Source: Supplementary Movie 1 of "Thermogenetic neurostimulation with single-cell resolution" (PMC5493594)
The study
The authors express heat-sensitive TRPA1 cation channels from snakes in cultured cells, mouse neurons and zebrafish sensory neurons, heat them with an infrared (IR) laser, and test what this does to the cells and to the animal.

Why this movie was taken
It belongs to the behavioural tests in living zebrafish. A larva 2 days post fertilization is mounted in low-melt agarose, with the agarose cut away from the tail so that the tail is free. By the text, the larva should be one expressing rattlesnake TRPA1 (caTRPA1) and tdTomato in a few somatosensory neurons (trigeminal and Rohon-Beard), though the caption does not state the genotype. The stimulus is a 500-ms train of femtosecond pulses at 1,350 nm, 30 mW, focused to about 60 µm. The moment and site of the pulse in this clip are not stated. Single greyscale panel, seemingly transmitted light; no fluorescent marker is shown. 300 frames, printed clock 0 to 9.9866 s, about 33 ms apart. No scale bar.

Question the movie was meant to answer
Does the larva's tail movement change during a recording with a brief IR pulse, and if so, when, how and for how long?

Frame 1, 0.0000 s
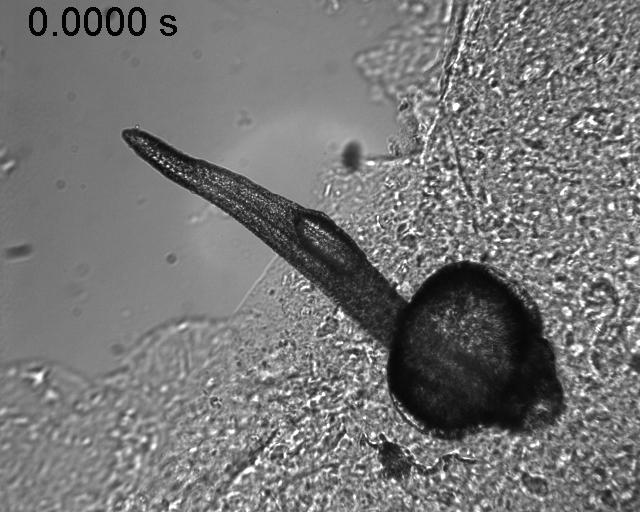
This 2-day-old zebrafish larva is a sensorimotor reflex system held by the head and yolk, with its tail left free to report the output. The large dark yolk and the head beside it sit in agarose, while the tapering tail extends into the cleared space.

At this age, larvae are known to answer touch with a fast body bend followed by swimming. Trigeminal neurons sense the skin of the head, and Rohon-Beard neurons in the dorsal spinal cord sense the trunk and tail. They excite hindbrain and spinal interneurons, which drive motor neurons and the segmented axial muscle; contraction alternating between left and right sides makes the tail beat.

The experiment asks whether brief local heating can enter this circuit at its sensory end. If this larva carries caTRPA1, warming should open the channel, let in cations including calcium, and depolarize the few expressing neurons. Those neurons cannot be seen here, and this frame shows no sign of the IR pulse, so tail movement is the readout.

For now the tail lies nearly straight with sharp edges, apart from a gentle curve of about 20 degrees between trunk base and far tail, so the axial muscles are probably at rest. One frame cannot rule out slow movement, and it sets the baseline posture.

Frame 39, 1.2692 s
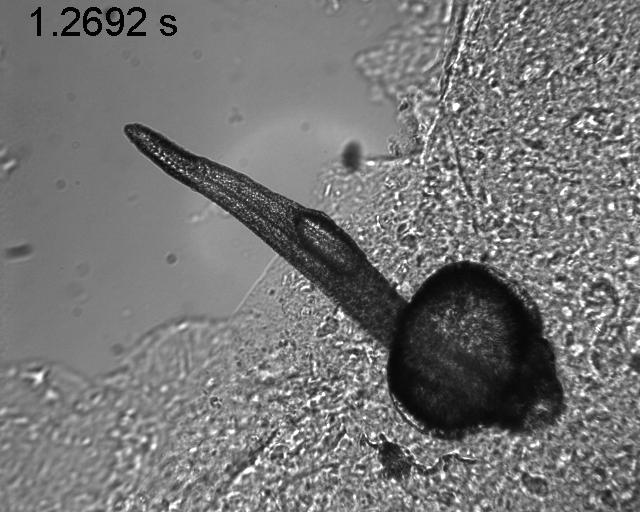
The larva's motor circuit stays quiet through this first 1.3 s. The tail keeps the same nearly straight posture, with no C-shaped bend, no alternation and no sudden step between any two successive frames, 33 ms apart. The spinal circuits are therefore probably not driving the axial muscle into a swim or touch-type escape.

The one change is a slow, one-way creep of the tail tip by about 2% of the tail's length, slowing as it goes, while the mid-tail moves far less and the yolk stays put. A motor-neuron-driven bend at this age develops within tens of milliseconds, so this is not a twitch. Nor does the water seem to carry the tail: particles floating beside it drift at a steady rate in a roughly perpendicular direction. The far tail is more probably relaxing from an earlier posture, through viscoelastic recovery of the tissue or fading muscle tone.

This stillness serves as a baseline. It does not show whether the IR pulse has already begun, because a pulse that failed to recruit the reflex would look the same.

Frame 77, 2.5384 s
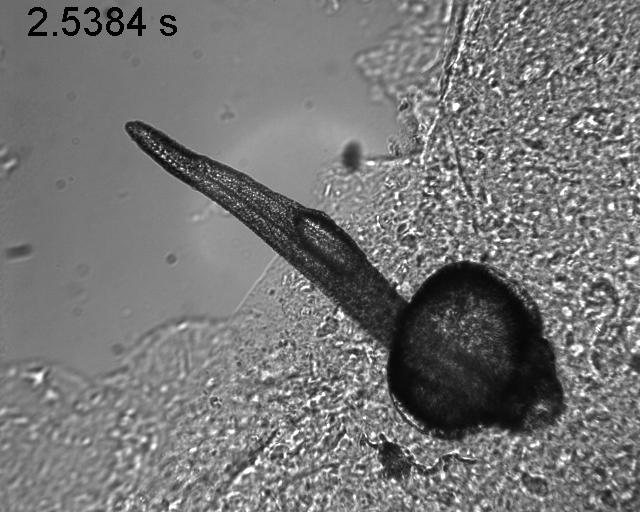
The larva's motor output stays silent through about 2.5 s. The tail holds its nearly straight posture in every frame, with no bend to either side, no beating and no sudden step, so the spinal circuits show no sign of driving the axial muscle. A twitch would have to start and fully reverse between frames 33 ms apart to be missed.

The tip creeps in the same direction as before, but only about half as far, while particles floating in the water keep drifting at nearly their earlier rate and at a wide angle to it. A slowing creep in steady water fits recovery of the far tail's own tissue or tone better than passive drift.

This quiet fits the larva's age. In other work, spontaneous twitching has already ceased by 30 to 34 hours (PMC4904276), and larvae then mostly rest until a sensory input triggers movement. A low background like this would make a later bend easier to link to a stimulus. A pulse that evoked no movement cannot be excluded.

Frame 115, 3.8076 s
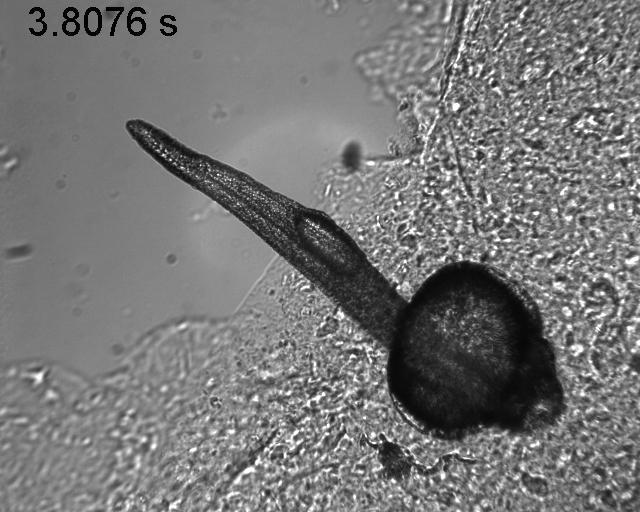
The larva stays at rest through 3.8 s. Its tail keeps the same nearly straight posture, with no bend, no beating and no jump between successive frames, so there is still no sign that sensory input is driving the spinal motor circuits.

The tail tip shifts by less than half a percent of the tail's length, again less than in the interval before, while some particles floating beside it keep drifting much further in another direction. The water is thus moving without carrying the tail, and the creep looks like the end of a slow relaxation within the far tail itself.

The quiet baseline now lasts almost four seconds. A 500-ms pulse spans about 15 frames, so a tail bend evoked by it should have shown, and even a single twitch lasting tens of milliseconds would probably have been caught. Probably the pulse has not yet come, but warming that left the sensory neurons below firing threshold, or made them fire too little to recruit the reflex, would look the same.

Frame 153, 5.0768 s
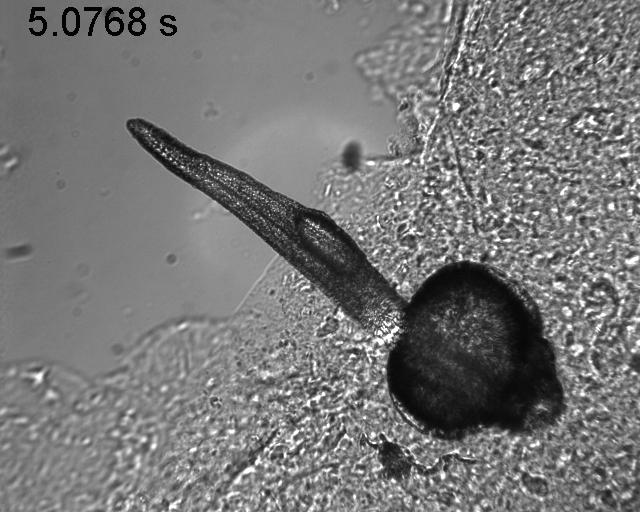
The larva has probably begun to receive the heat stimulus, but its motor circuit has not yet answered. A bright, speckled patch appears at 4.910 s, at full strength within one frame, over the trunk base where it meets the yolk, and at 5.08 s it is unchanged. Its sudden onset, confined area and lack of tissue movement fit scattered or laser-generated light from the IR pulse better than a change in the tissue. Its bright core is about one-sixth of the yolk's width, which is plausible for a focus of about 60 µm blurred by scatter.

A focus here would probably warm Rohon-Beard neurons or their skin endings rather than trigeminal cells in the head. The patch is brightest near the body edge opposite the oval compartment that is probably the yolk extension; if so, that edge is the dorsal one, where the spinal cord and Rohon-Beard cell bodies lie. If they carry caTRPA1, they must first warm past the channel's threshold, depolarize and fire before spinal interneurons can recruit muscle.

The tail is still nearly straight, so this sequence is probably incomplete. With heating under way for about 0.17 to 0.2 s, the lack of a bend does not yet mean failure, and the patch itself does not show that any neuron has fired.

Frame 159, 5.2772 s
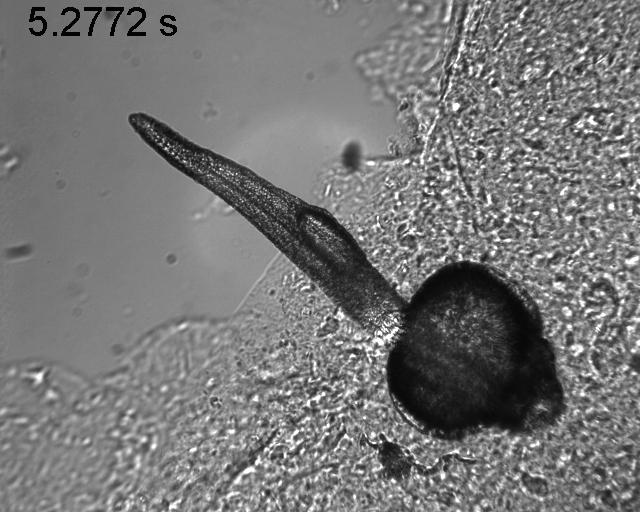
The larva's motor circuit probably begins to answer here, while the heat is still on. A barely detectable shift of mid-tail and tip appears at 5.244 s; one frame later, about 33 ms, the tail and the trunk just behind the yolk shift together toward one side, the tip by about 1.5% of the tail's length. The displacement is small, but this sudden step differs from the earlier slow creep, and nearby floating particles stay put, so a first axial muscle contraction fits better than drift.

The bright patch at the trunk base persists. If it marks the pulse, the clear step comes 0.33 to 0.40 s after onset. In other work, light-activating one Rohon-Beard neuron starts a fast turn after about 30 ms, and a rarer slow flexion after about 80 ms (PMC4904276). Most of the delay here therefore probably lies before spinal relay, as the tissue climbs to the channel's threshold and the sensory neurons depolarize. A spot this small should do much of its warming early, so slow accumulation of heat or of sensory firing may fill the rest.

Native heat-sensing neurons, or direct warming of spinal cord or muscle, could also start a bend. One frame cannot yet show whether it will grow or alternate.

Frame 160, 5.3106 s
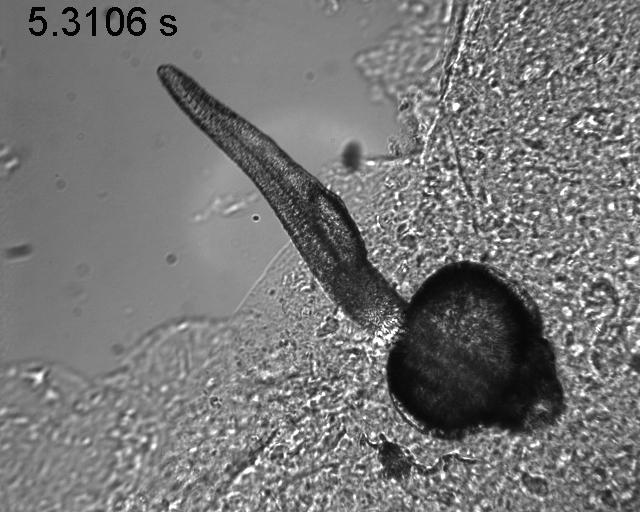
The larva's axial muscle now drives a clear tail bend, confirming that the step one frame earlier was the start of a motor response. Within 33 ms the whole free tail swings about 10 degrees to one side and the tip travels nearly a fifth of the tail's length, while the yolk stays fixed and suspended particles hold their places.

The bend is sharpest in the trunk just behind the yolk, where the body wall on the side of the swing becomes more indented; the far tail stays comparatively straight and trails behind. Motor neurons are probably exciting the muscle segments on that side, strongest near the anchored trunk. The trailing could reflect activation passing tailward, as in swimming, or simply water drag on a passive tail.

The bright patch persists, so the bend probably grows during heating. This strengthens the link in time, but not the choice between caTRPA1-expressing neurons and native or direct heat effects. No reversal has occurred yet.

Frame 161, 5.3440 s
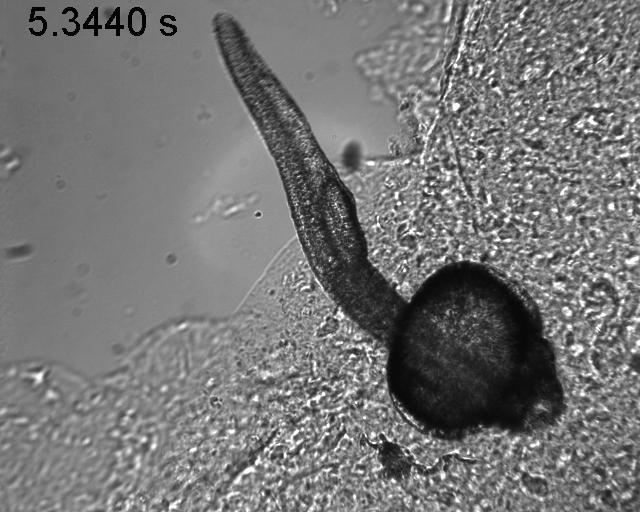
The larva's axial muscle keeps contracting on the same side, deepening the bend just as the heat stimulus probably ends. The bright patch at the trunk base is gone, including where it spilled past the body edge, so the laser shutting off explains this better than tissue moving out of the beam. The patch lasted at most about 0.46 s, roughly a 500-ms pulse though slightly short by this clock.

The tail swings about another 13 degrees and its tip travels about a fifth of the tail's length. The trunk behind the yolk is again the hinge; the mid-tail now leads and the far tail trails, through water drag or a later tailward contraction.

Continued bending does not prove self-sustaining circuit activity: tissue needs time to cool, and muscle tension outlasts its drive. The bend also builds more slowly than a typical Mauthner-driven escape, which in other work forms within about 10–20 ms, so slower spinal recruitment is plausible. No reversal is visible yet.

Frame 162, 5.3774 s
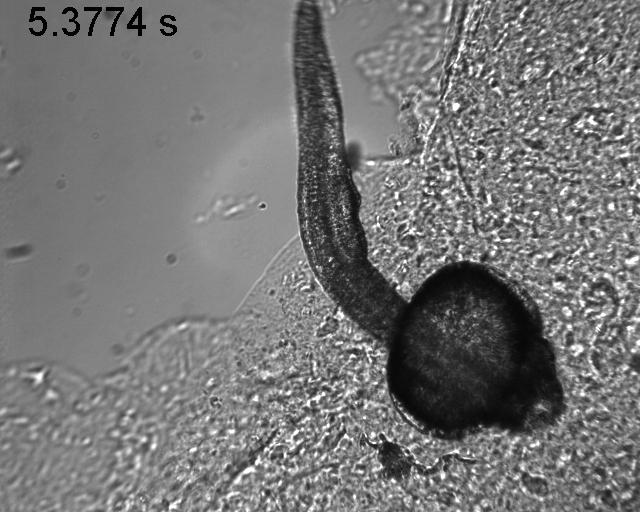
The larva's axial muscle keeps shortening on the same side, and the bend speeds up although the presumed heat pulse is already over. The tail swings roughly another 19 degrees, against about 10 and 13 in the two preceding steps, and the tip reaches the edge of the view.

The trunk just behind the yolk remains the hinge. The body wall on its inner side buckles into small folds while the outer side is smooth, as expected if muscle segments shorten on one side and stretch the other. The far tail is streaked by fast motion, and a nearby particle is now carried along by the water.

A roughly 60-µm spot should lose much of its heat within milliseconds to tens of milliseconds, so this acceleration probably reflects spinal motor drive outlasting the stimulus, though muscle tension already building could contribute. It does not identify the heated cells. There is still no reversal, so a swimming rhythm is not yet shown.

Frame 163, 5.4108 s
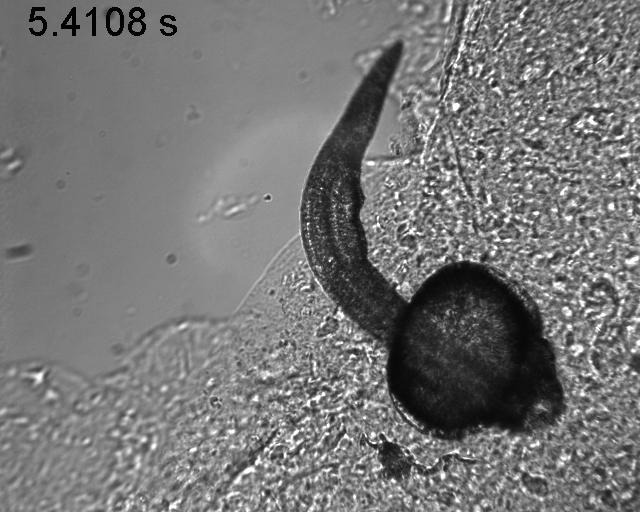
The larva's same-side bend now spreads tailward. The trunk just behind the yolk, the hinge until now, barely changes its angle, while the mid-tail curves inward and the far tail swings about another 30 degrees, the largest step so far, bringing the tip back into view. The whole body now forms a broad C-like arc.

The far tail no longer merely trails: it has swung past the line of the mid-tail, which water drag alone would not produce. Motor neurons are therefore probably recruiting muscle segments farther down the body, in the head-to-tail order known from swimming and coiling, though momentum could add a whip-like overshoot. The inner body wall stays folded, as expected if the front segments remain shortened, though skin and fin fold would also buckle passively.

The far tail darkens and loses its internal texture, and the body's projected length begins to shrink, so the tail is probably tilting out of the focal plane as it bends. The bend has outlasted the presumed pulse by roughly 70 to 100 ms, favouring continued spinal drive. It has not reversed, so alternation remains unshown.

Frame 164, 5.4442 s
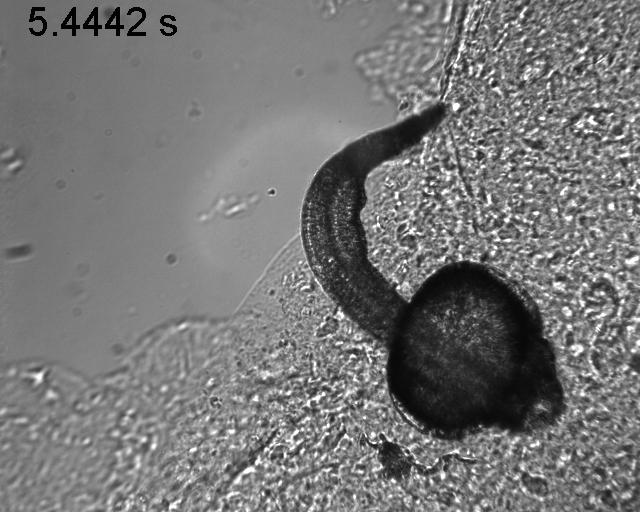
The larva's contraction keeps moving tailward: the trunk behind the yolk holds its curve almost unchanged, while the far tail folds inward by roughly another 30 degrees. The tightest bend now lies between mid-tail and far tail, where the inner body wall forms a sharp notch, and the tip overlies the agarose border.

Such a large further step, as big as the one before and with the front body nearly stationary, makes momentum alone less likely. Motor neurons are probably recruiting successively more posterior muscle segments while the anterior ones stay shortened, giving a deep, coil-like bend rather than a travelling swim wave, in which the front would already be relaxing.

The response now outlasts the presumed pulse by about 100 to 130 ms, so spinal drive probably persists without heating. The agarose beside the tip is not displaced, so the tail is probably passing above or below it rather than pushing against it. No reversal has appeared.

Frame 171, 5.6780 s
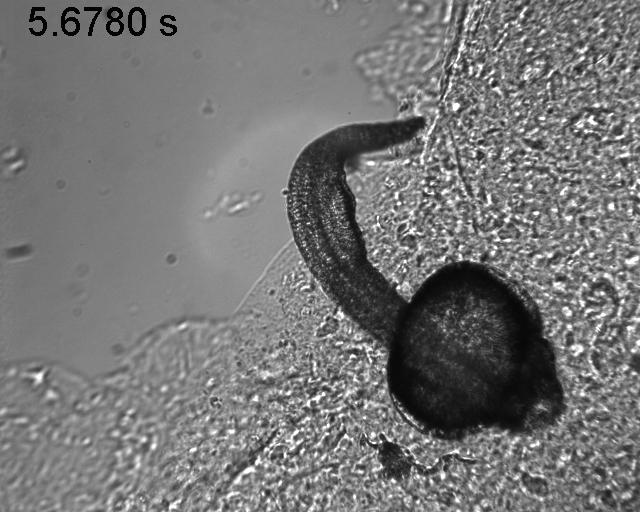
The larva's coil reaches its peak, holds briefly, then starts to open. The far tail folds inward by roughly another 35 degrees, slowing until about 5.54 s, while the front trunk keeps its curve. The deep bend then barely changes until 5.61 s, about 0.27 s after the presumed pulse ended, so motor neurons are probably still holding tension on that side. At the peak the body's projected midline is about 14% shorter than at rest and the far tail is dark and blurred, so the coil probably also carries the tail out of the focal plane, as a lateral bend would in a rolled body.

Between 5.61 and 5.68 s the trunk swings back outward and straightens, carrying the still-hooked far tail with it. Anterior muscle therefore probably releases before posterior muscle, matching the order in which they bent. Falling motor drive and elastic recoil of the notochord and body wall could explain this, and contraction on the opposite side could help. The tail has not crossed its resting line, so alternation is still unshown.

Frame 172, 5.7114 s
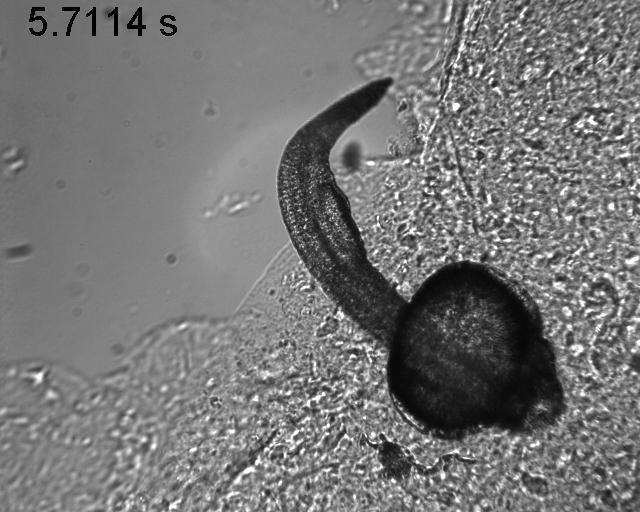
The larva's posterior muscle now lets go as well, so the coil opens from front to back. In one frame, about 33 ms, the far tail swings outward by roughly 25 degrees and the tight inner notch between mid-tail and far tail widens into a smoother curve. The mid-tail shifts outward only a little, and the trunk next to the yolk hardly moves. This supports the earlier reading that anterior segments release before posterior ones.

The far tail opens about as fast as the front trunk first bent. Falling motor drive with elastic recoil of the notochord and stretched body wall could account for that, but contraction on the opposite side could be adding to it, and shape alone cannot separate them. Small folds remain along the inner trunk wall, where skin and the compartment beneath are still compressed; they show that the bend persists there, not that muscle is still active.

About 0.37 s after the presumed pulse ended, the body is still curved toward the original side, so alternation is not yet shown.

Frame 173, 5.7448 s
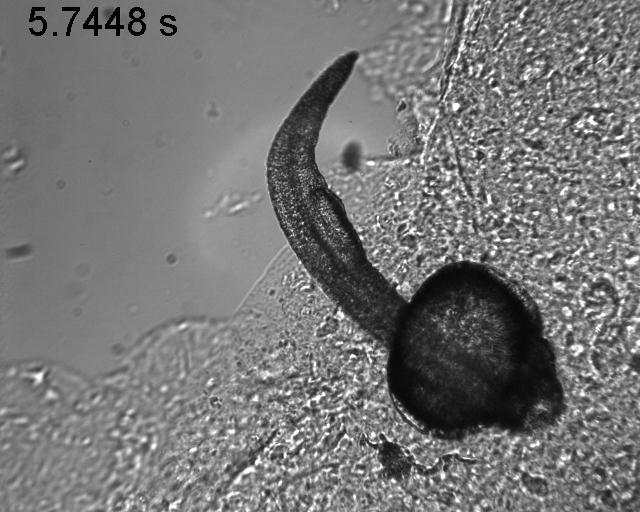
The larva's coil keeps opening as posterior muscle relaxes. The far tail swings outward by roughly another 15 to 20 degrees, somewhat less than the 25 or so of the previous step. The tight curve between mid-tail and far tail spreads into a long, shallow arc. The mid-tail shifts outward a little, while the trunk beside the yolk stays put.

A slowing return fits motor drive that is fading, with the notochord and stretched body wall recoiling against water drag. A strong contraction on the opposite side would be more likely to keep the tail accelerating, though two steps cannot exclude a weak one.

A distinct crease remains on the inner trunk wall even as the tail behind it unbends. It lies at the tailward end of an oval compartment that was already visible at rest, so it probably belongs to tissue such as the yolk extension rather than to shortened muscle.

About 0.4 s after the presumed pulse ended, the tail is still curved to the original side, with no alternation.

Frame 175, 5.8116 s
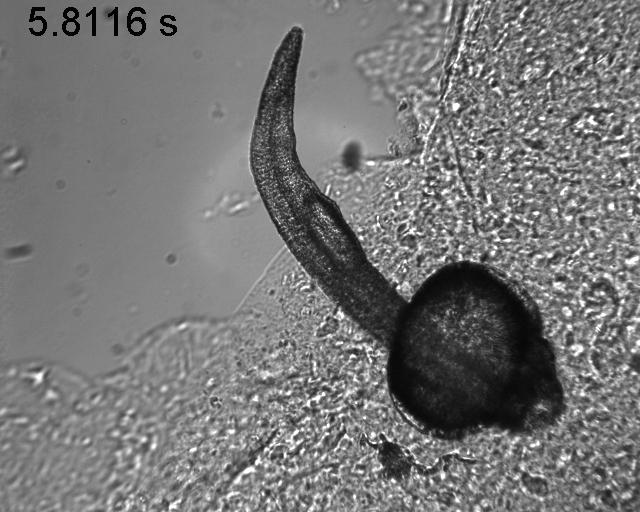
The larva's coil is still unwinding, and each step is slower than the last. Over the two frames the far tail swings outward by roughly 13 and then 11 degrees, against about 25 and 15 to 20 in the preceding steps. The mid-tail follows outward a little, while the trunk beside the yolk hardly moves.

This steady slowing while the tail is still bent supports fading motor drive and elastic recoil of the notochord and body wall, damped by water. A strong opposite-side contraction now looks less likely, although weak opposing activity or lingering tension on the original side cannot be excluded.

The inner trunk bulge and crease persist as the tail straightens, outlining a long compartment with a rounded tailward end that is probably the yolk extension.

Nearly 0.5 s after the presumed pulse ended, the tail remains curved to its original side, without alternation.

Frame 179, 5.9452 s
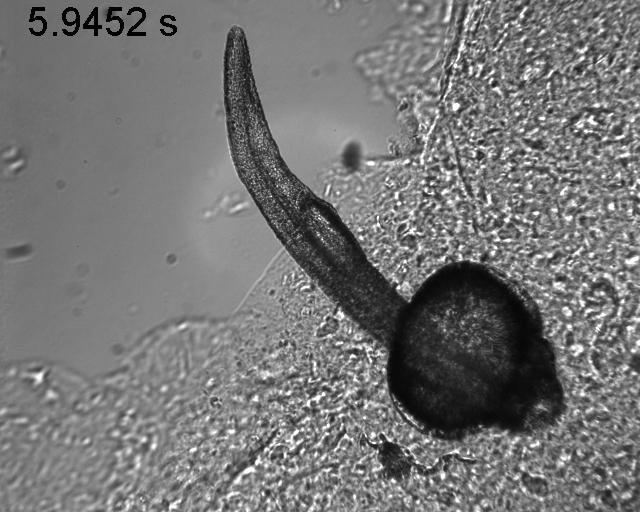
The larva's tail keeps relaxing toward rest, with no sign that the motor circuit has started a second stroke. Over four frames, about 0.13 s, the far tail swings outward by roughly 20 degrees in total, about 5 degrees per frame, half the speed of the preceding steps. The trunk beside the yolk barely moves, so most of the remaining unbending is in the mid-tail and far tail.

A smooth decline in speed, without a jerk or overshoot, is what a stretched notochord and body wall would give while recoiling through water as motor drive fades. Weak residual tension on the original side could also slow it, and weak opposite-side drive cannot be excluded.

The compartment that is probably the yolk extension lies along the inner side of the curve. Because it is ventral, the trunk is probably rolled, and part of the apparent bending may be twist.

About 0.6 s after the presumed pulse ended, the tail is still curved to its original side. So far this is one large bend and a slower return, not swimming.

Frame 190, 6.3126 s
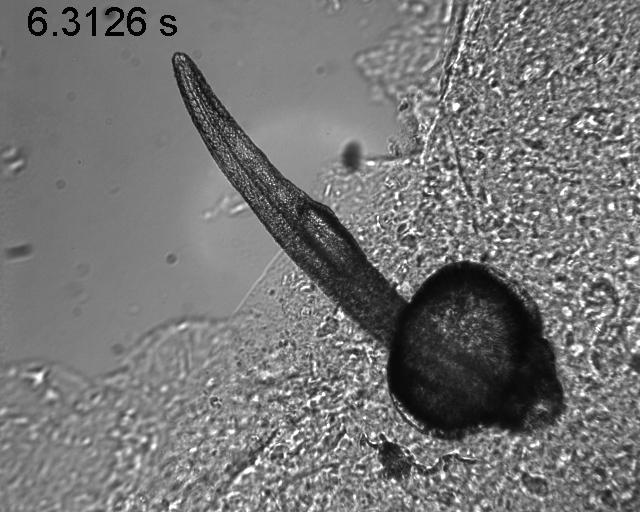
The larva's tail is easing almost back to straight, in one smooth, slowing return with no second stroke. Over about 0.37 s the far tail swings outward by another 20 to 25 degrees, and the tip covers roughly a third as much distance per frame by the end as at the start. The trunk beside the yolk stays still, so the unbending is again in the mid-tail and far tail.

This gradual decay, without overshoot, weakens the case for opposite-side contraction. It also seems slow for elastic recoil alone: a small tail freed of muscle tension would probably spring back sooner. Fading low-level motor drive on the original side, or slow viscoelastic give in the notochord and stretched tissue, could be holding it back; posture alone cannot separate these.

Nearly 1 s after the presumed pulse ended, a slight curve toward the original side remains. The response so far is one bend with a prolonged recovery, without alternating swimming.

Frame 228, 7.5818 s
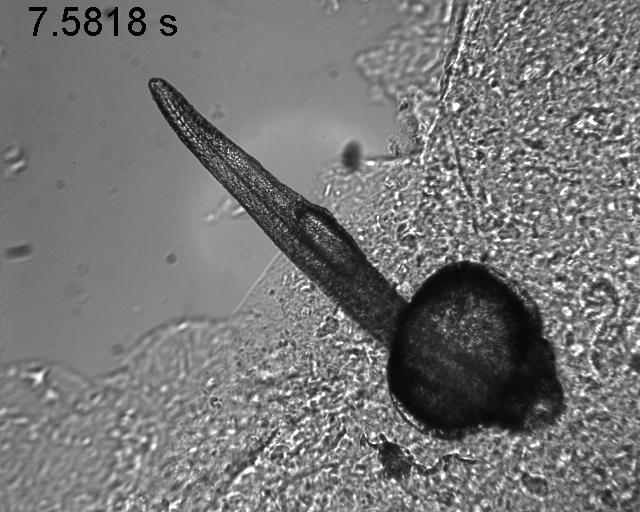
The larva's tail eases toward rest with the motor circuit apparently quiet. Over about 1.27 s the far tail swings outward by only another 10 to 13 degrees; the tip covers roughly a tenth of the tail's length, most of it before about 6.95 s, and by the end it creeps at only about 2% of the tail's length per second. The trunk beside the yolk stays fixed.

The return has two phases: an early part that roughly halves every 0.2 to 0.25 s, then a much slower creep that has not stopped. No jerk, overshoot or second bend interrupts it. Viscoelastic recovery of the notochord and stretched tissue, which often has fast and slow components, would give such a decay, and so would slowly fading muscle tone; posture cannot separate them. Phasic swim drive looks unlikely.

About 2.2 s after the presumed pulse ended, only a faint curve toward the original side remains, although the tip still lies about 14% of the tail's length from where it was before the bend. The bend is therefore largely reversible, with no sign that local heating left the tail gripped in contraction. Whether the neurons could respond again is untested.

